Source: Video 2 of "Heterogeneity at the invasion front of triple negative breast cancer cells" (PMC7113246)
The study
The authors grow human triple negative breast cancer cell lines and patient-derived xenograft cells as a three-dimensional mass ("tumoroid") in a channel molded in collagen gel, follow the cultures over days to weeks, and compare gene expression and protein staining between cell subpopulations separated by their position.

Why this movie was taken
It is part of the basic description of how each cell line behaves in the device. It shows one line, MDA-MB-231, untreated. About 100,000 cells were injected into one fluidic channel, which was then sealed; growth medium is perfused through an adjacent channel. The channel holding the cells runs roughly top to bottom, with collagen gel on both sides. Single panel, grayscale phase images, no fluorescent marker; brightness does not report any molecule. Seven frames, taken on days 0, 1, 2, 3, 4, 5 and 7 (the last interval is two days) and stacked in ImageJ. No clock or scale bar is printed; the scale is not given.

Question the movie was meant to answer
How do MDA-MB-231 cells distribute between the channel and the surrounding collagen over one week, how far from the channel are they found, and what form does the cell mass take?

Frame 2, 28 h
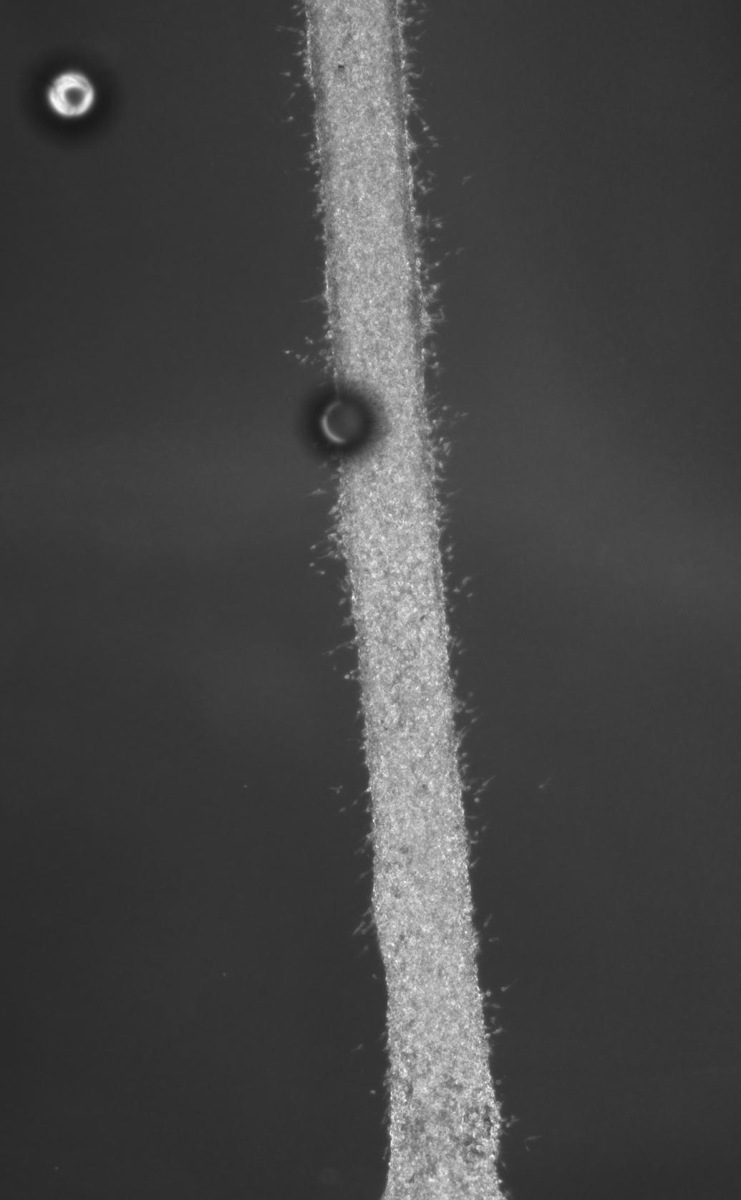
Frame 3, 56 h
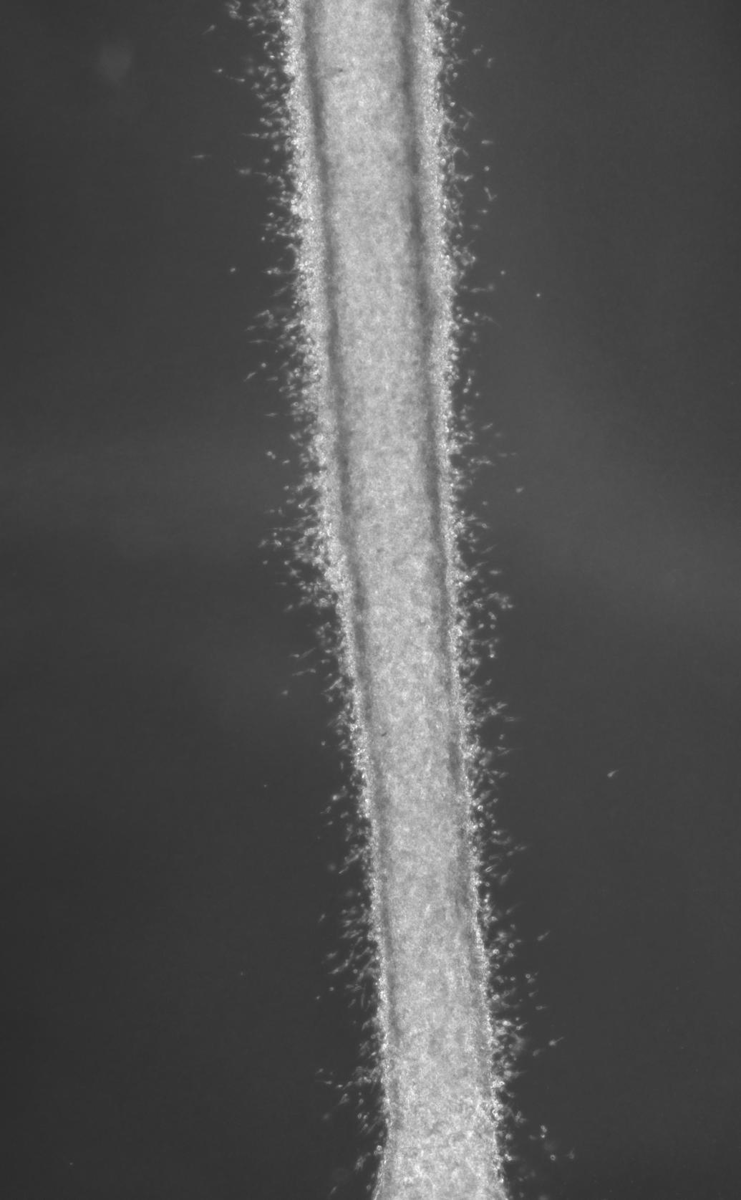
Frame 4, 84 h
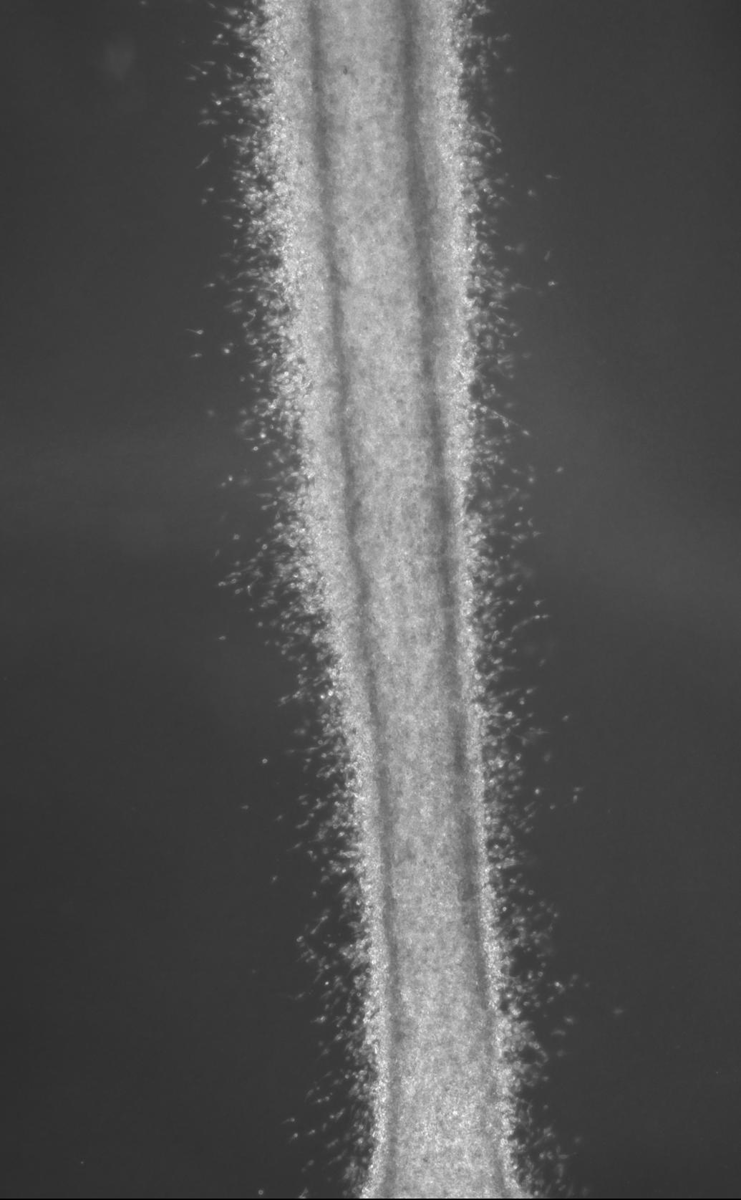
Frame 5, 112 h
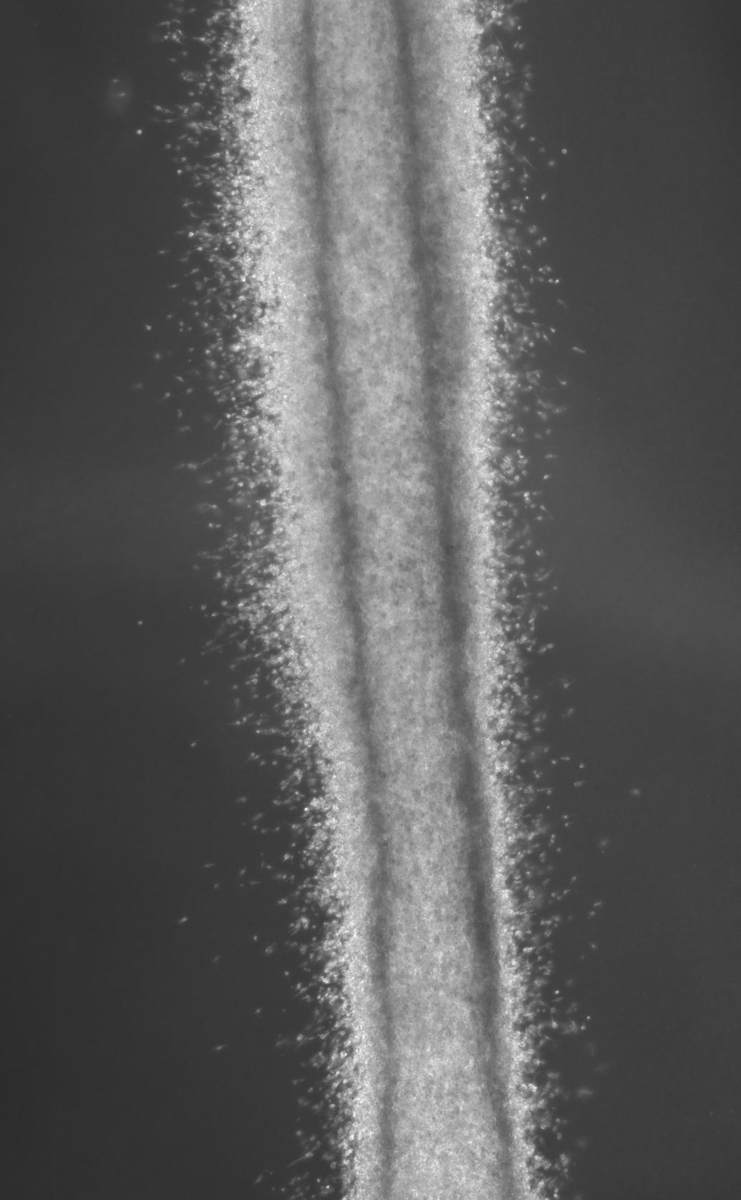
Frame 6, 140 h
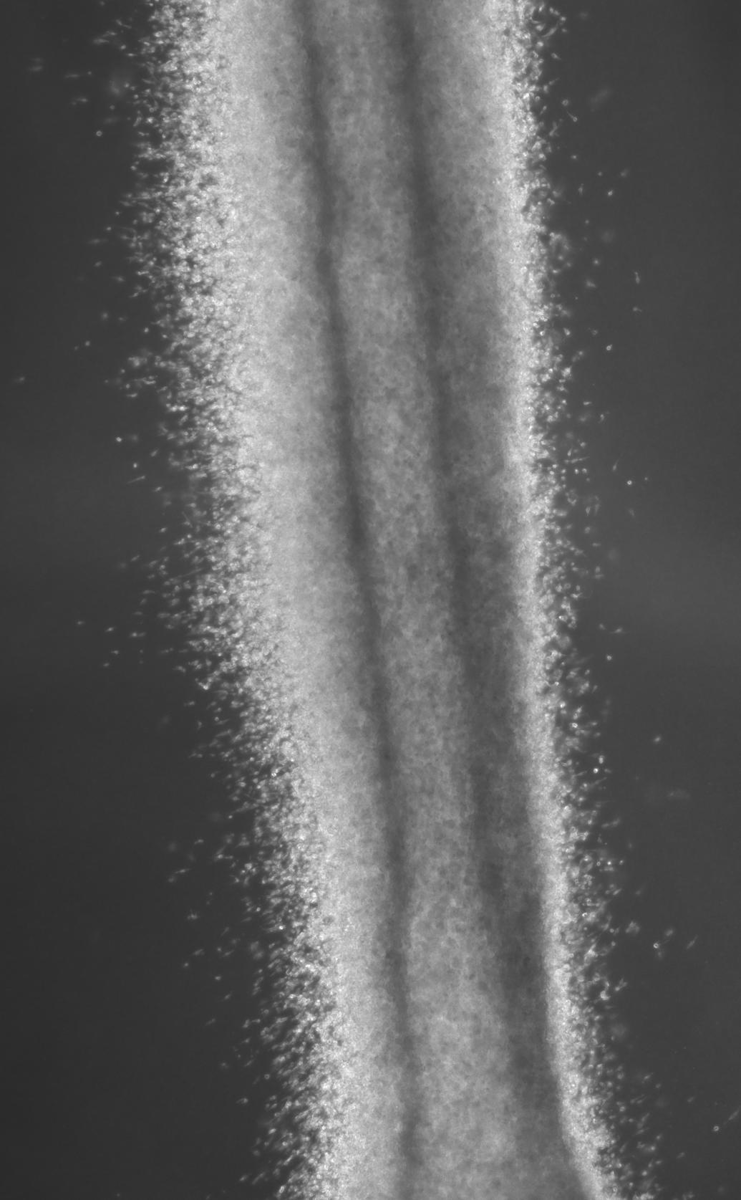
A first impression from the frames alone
A core/rim boundary persists for days although the rim keeps growing and collagen keeps arriving. Seen: two nearly parallel dark bands appear by days 1-2 and still separate core from rim on day 7. They are broader and blurrier by then, and the spacing between them barely changes. No strands or files of cells are resolved bridging them. Meanwhile the gel texture keeps converging and the rims grow to about three core widths. If the rim were mainly fed by the core, heavy traffic should cross the bands. Inference: the core may have become largely cut off by a sleeve of compacted collagen or a cell-poor cleft, with the rim a self-sustaining population founded by early emigrants. Shading at the curved edge of the core, or cells crossing above or below the focal plane, could give the same picture.

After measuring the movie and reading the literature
Old channel outline stays visible under spreading cells
In one week-long culture of breast cancer cells, two dark lines stay near the wall of the original channel while cells spread far beyond it, but the images cannot show whether those lines are packed cells, squeezed gel or a gap, or whether cells can cross them.

When MDA-MB-231 cells leave their collagen channel, its outline does not vanish. In the one movie of this line, two dark bands lie close to the contracted channel wall: 0/24 rows on days 0 and 1, 14/24 on day 2, 24/24 on days 4, 5 and 7. Their spacing stays at 88-99 px while the whole mass widens from 140 to 475 px. The observation holds, with a slightly later start than stated. Inward gel movement is measurable only from day 1 to day 3.

Whether the bands isolate the core is untested. No bridging strands are seen, but single cells cannot be resolved there: day-7 band texture is 2-3 grey levels against 10-16 at the fronts. A standing outline says nothing about traffic through it.

What the bands are made of is also open. In these phase images loose cells are bright and packed tissue dark. Here brightness falls from the rim edge inward, and core and bands dim together. I favour a thick, strongly scattering wall zone, at about 50%. Against this: the bands never become darker than gel, rim width predicts band brightness poorly, the day-2 band looks like a gap, and HCC1937 sections show pale space beside the strand. My projection model uses an assumed response and does not exclude a sleeve with few cells.

The rim's size gives limited support for growth in place. On day 7 it is 3.9 times the core by projected width, or about 23 times by volume if cylindrical and equally packed. Supply by a small core alone is then hard late on. Early it is not: on day 2 the ratio is only 0.6 (flat) or 1.5 (cylinder), and the cylinder estimate doubles every 21-23 h through day 5, then every 51 h, so early emigration may contribute. None of this needs a barrier. Earlier work with the same device placed proliferation mainly at the interface and in invaders.

The pattern does not generalise: 0 of 5 other movies show a stable pair; SUM149 has a brief one and HCC1937 irregular wall lines. The paper prints the bands in Fig 1B, does not discuss them, and its figures and captions contain no MDA-MB-231 section. A section with nuclei and collagen would separate dense sleeve from gap; photoconverted core cells would test traffic.

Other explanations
(1) Cell-poor cleft or sleeve, about 30%. For: day-2 band greyer than both flanks with clear edges, no cells resolved; HCC1937 sections show a pale zone or tear beside a continuous strand and SUM149 sections show clefts, though fixation can cause both. Against: added cells above and below should wash a gap out (toy model with saturating brightness 114 to 195) while the band fell from about 130 to 80; but with thick-tissue darkening the toy model also lets a sleeve dim, giving a weak minimum beyond the gap, so this is not decisive. (2) Refraction or edge shading alone, about 20%. For: straight, bilateral, at the wall. Against: 0/24 rows on days 0-1 at the same wall, bright not dark edges in both PDX movies. (3) Closed barrier isolating the core: a functional claim that could go with any of these, about 8%, untested. (4) Drift, duplicate frame or display artefact, under 2%: bands follow the tissue through frame shifts of 22-26 px.

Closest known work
Nearest: PMC5589910 (opened by passages): same device with prostate cells; debris in the PC3 interior, Ki-67 mainly at the tumoroid/collagen interface and in invading cells. Same: inner mass, interface and outer growing cells. Differs: other cells, three weeks, no paired dark bands in the passages read. PMC13768457 (opened by passages): MDA-MB-231 spheroids pull matrix inward from over 500 um. Same: inward matrix movement by this line. Differs: spheroids in basement membrane extract, no lasting core outline in the passages read. PMC13523129 (opened by passages): MDA-MB-231 in a tubular collagen lumen, Ki67 cells inside and outside; three days, no isolating sleeve in the passages read. PMC11069407, PMC12242829, PMC13639091: abstract openings only, matrix contraction or remodelling around embedded spheroids. Left as new: only the measured persistence of the channel outline in one culture.

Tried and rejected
Gel tracking after day 3: too few reliable matches. Continuity on days 2-4: rim sample misplaced. Local rim width against band brightness: weak and mixed. Automated detection across movies also fires on gaps, aggregates and dark cores, so read with the images. Toy model: assumed response, direction only, and it does not exclude a sleeve. Size argument for a self-growing rim: depends on geometry and packing, and early cylinder growth (doubling 21-23 h, days 2-4 and 4-5) is fast enough that core supply or looser packing may be needed. Searches found no direct match.

